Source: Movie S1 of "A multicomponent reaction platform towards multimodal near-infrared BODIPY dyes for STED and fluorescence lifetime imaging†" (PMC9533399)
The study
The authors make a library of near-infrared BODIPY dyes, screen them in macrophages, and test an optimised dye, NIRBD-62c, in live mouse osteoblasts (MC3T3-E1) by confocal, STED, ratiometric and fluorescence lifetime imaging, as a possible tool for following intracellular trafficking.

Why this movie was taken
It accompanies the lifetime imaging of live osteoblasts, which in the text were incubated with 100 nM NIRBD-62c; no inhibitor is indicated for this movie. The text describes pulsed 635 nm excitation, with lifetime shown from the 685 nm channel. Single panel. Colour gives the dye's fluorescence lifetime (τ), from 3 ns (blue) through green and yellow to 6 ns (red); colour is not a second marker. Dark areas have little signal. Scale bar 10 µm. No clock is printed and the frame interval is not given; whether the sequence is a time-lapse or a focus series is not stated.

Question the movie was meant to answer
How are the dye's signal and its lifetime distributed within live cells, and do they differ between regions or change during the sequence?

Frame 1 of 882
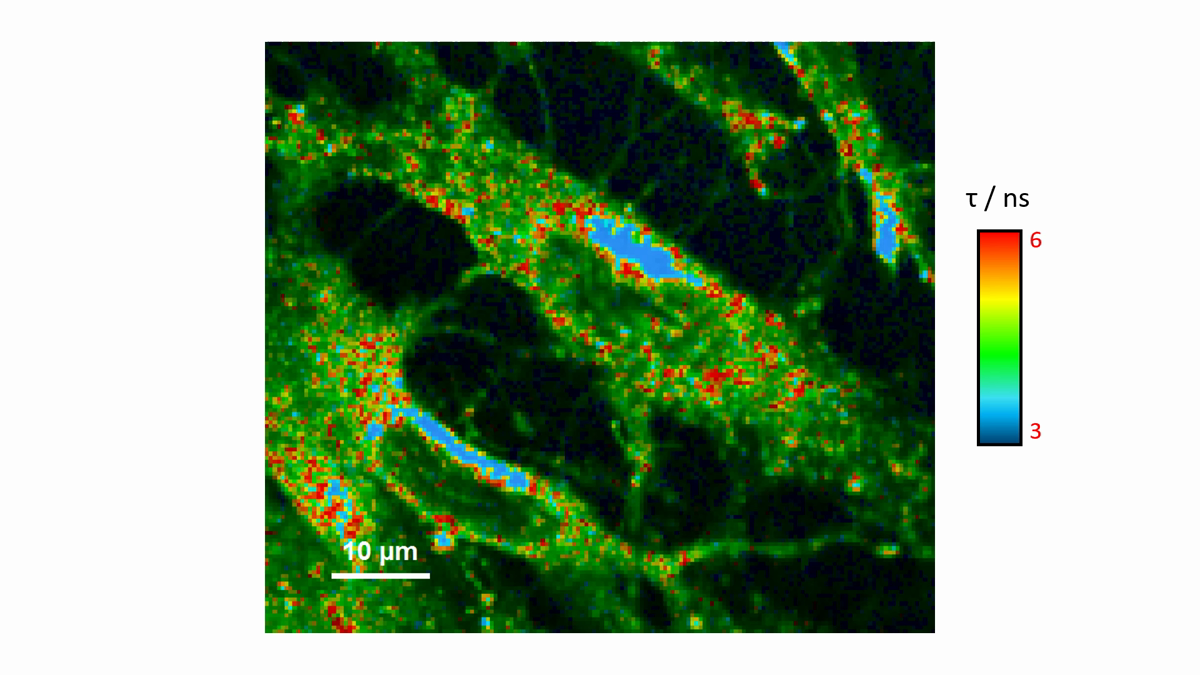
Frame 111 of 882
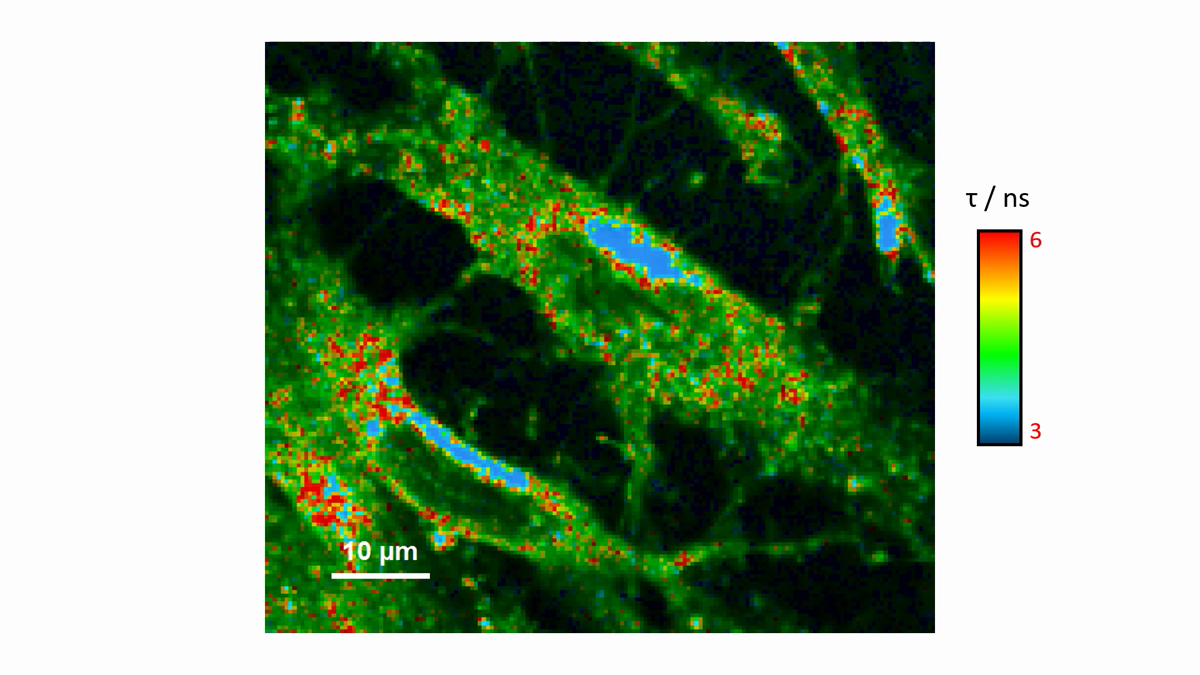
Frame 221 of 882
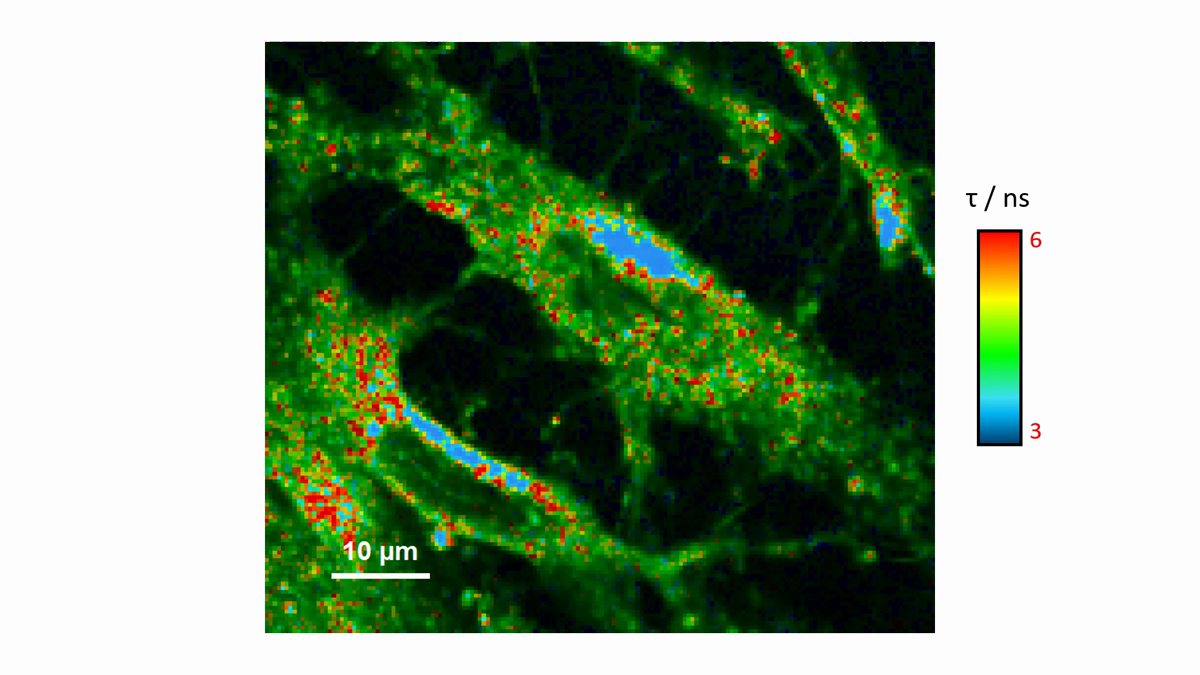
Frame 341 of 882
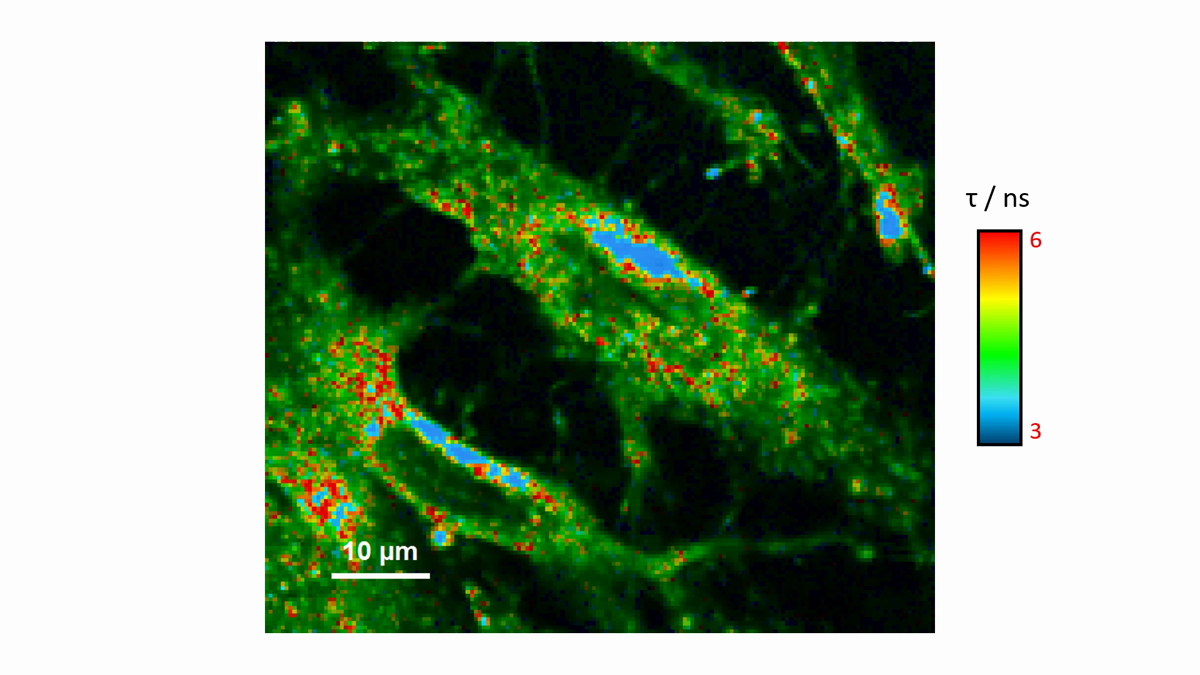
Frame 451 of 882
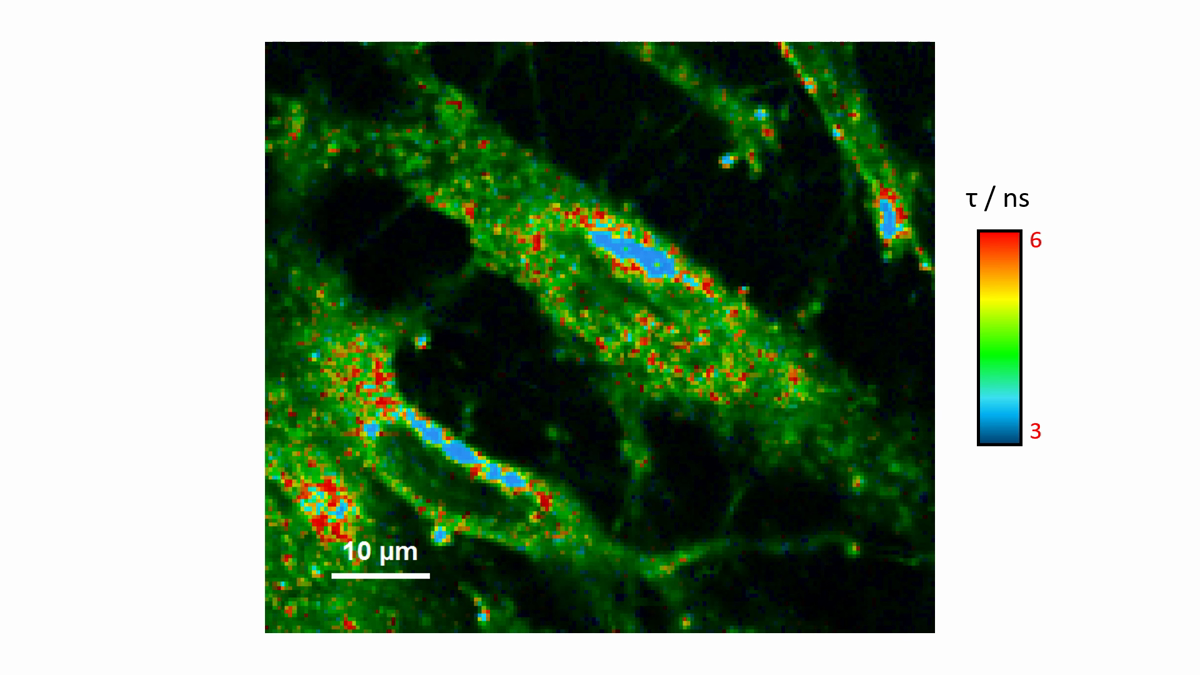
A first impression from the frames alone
Displayed lifetime follows local signal in a non-monotonic order: dim about 4.1 ns, intermediate near 6 ns, brightest 3 ns or less. Seen: every short-lifetime patch is bordered by near-6 ns pixels, and patch pixels that dim usually become long-lived. Bodies with no connection to a cell show the same order: the drifting body is near 3 ns when bright (778-803), near 6 ns at 728 and mid-range when dim (753). Inference: objects of quite different composition are unlikely to share this sequence unless signal level or local dye density controls the displayed value. Crowded or aggregated dye could shorten the lifetime, but pile-up alone would not give the long rim, so a fit or display artefact at intermediate counts is a real possibility. This decides whether the lifetime map can be read as a map of membrane environment.

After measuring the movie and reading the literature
Lifetime colours shift with brightness, casting doubt
In both lifetime movies of this paper the typical colour changes with brightness (dim pixels sit on one fixed green and brighter ones drift towards red, while blue is found almost only among the very brightest), so red and blue should not be read as different membrane environments without a control, although position also matters.

The movie shows living osteoblasts carrying a near-infrared membrane dye, coloured by fluorescence lifetime. The natural reading is that blue, green and red are different membranes. The first reader suspected that brightness sets the colour. That is partly right.

What cannot be tested comes first: there are no raw decays, no laser-power or dose series and no lifetime standard, so the cause stays open.

What is seen: the file holds about 58 images. Dim pixels read 4.25 ns, brighter ones have a median of 5.26 ns, and the brightest 3.26 ns. Signal halves during the movie, yet the medians hold in all 58 images. The rise appears in 11 of 12 testable tiles and the fall in 9 of 9; in the other movie it is 10 of 10 and 5 of 7. The green is not a scatter but a fixed value.

Several results limit the claim. Brightness alone predicts only 22-39% of the variation in colour; among bright pixels, place predicts more. At the top of the range, pixels that were blue early stay blue and pixels never near blue do not become blue: 0 of 42 and 0 of 275. In the other movie 7 of 8 very bright isolated bodies are not blue. Red rims are not universal, and only a fifth of pixels leaving blue turn red. The display saturates, so these may hide brightness differences, but they also fit real dense dye.

Evidence for a distortion: once dim, ex-blue pixels match the rest, 0 of 179 below 3.5 ns. Halos of isolated blue-core bodies read about 4.2 ns in 4 of 4 body-images, though if all dim pixels are pinned, a halo cannot reveal its true lifetime. A drifting body reads blue, red or green at different brightness, assuming it is one body. Scatter grows with brightness, opposite to photon noise. Near 6 ns exceeds every tabulated solvent value and the paper's control histogram.

Pile-up simulations shorten lifetime but never reach 6 ns. The Methods fix one component at 1.5 ns and display the other, a possible fitting bias, but how the movies were processed is not stated.

I put a distortion at about 60% and self-quenching as the main cause of blue at about 25%. The paper does not plot lifetime against intensity in any figure I opened. Its 4.2 against 4.4 ns comparison is not tested. The nearest paper opened describes count-rate distortion in general; what remains is a caution about two movies.

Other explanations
1. Real self-quenching or aggregation of dense dye as the main cause of blue, about 25%. For: blue is confined to very bright pixels, persists (lag-1 correlation 0.66) and keeps its place at high V; crowding shortens lifetime elsewhere; water gives 2.44 ns. Against: halos near 4.2 ns in 4 of 4 body-images (though if dim pixels are all pinned by fit or export, a halo cannot show its true lifetime, which weakens this), and no route to 6 ns.

2. Pile-up or dead time alone, about 5% as sole cause, plausible for blue. For: the brightest are shortest; 20 MHz, SPCM-AQR and TimeHarp detection. Against: simulated mean arrival 4.21 to 1.84 ns and fitted long lifetime at most about 4.6 ns, never near 6; an arbitrary detector shift gave 5.1 ns but no fall. Dead times were assumed.

3. Distinct membrane environments for red and blue, about 10%. For: place explains as much colour as V or more, and red is partly persistent (lag-1 0.29). Against: values beyond the solvent range and a body changing class. The paper's 4.2 against 4.4 ns ROI difference is a separate matter and is not tested.

4. Photon noise: rejected for the trend (wrong direction), possible for part of the flicker.

5. Video compression: unlikely for the trend; native pixels are 4-5 screen px and both movies show a rise.

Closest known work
Nearest: PMC12052397 (opened in part) describes "intensity-dependent distortion of the fluorescence decay" from dead time and pile-up, and the ~5% count-rate rule. Same kind of bias; differs: different hardware, and no dim-fixed, then long, then short sequence in the passages read.
PMC9144122 (opened in part): first-photon pile-up underestimates lifetime; only the blue limb resembles it.
PMC7000240 (opened in part): dead time and pile-up deform decays.
PMC9986866 (opened in part): crowded Texas Red lipid, 3.92 to 3.18 ns; resembles rival 1, no long stage.
PMC11427787: search listing only.
PMC9533399 (source, opened): does not report it.
Left as new: only the description of this three-step colour order in these two movies; its cause is untested.

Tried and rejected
My first draft said colour is "largely predicted" by brightness; the held-out test gives 22-39%, with place equal or better at high V, so I withdrew that and lowered the artefact from 75% to 60%.
Black-level clipping pins dim pixels but narrows bright ones. Pile-up and dead-time simulations never reach 6 ns; the detector shift in a check was arbitrary. Counts from frame-to-frame variance are lower bounds mixed with movement and compression, and not used. The automatic tracker lost the body and crashed after the main results; positions were then set by eye. Images 791 and 803 are the same image. None of the six searches returned a title or opening describing this order.

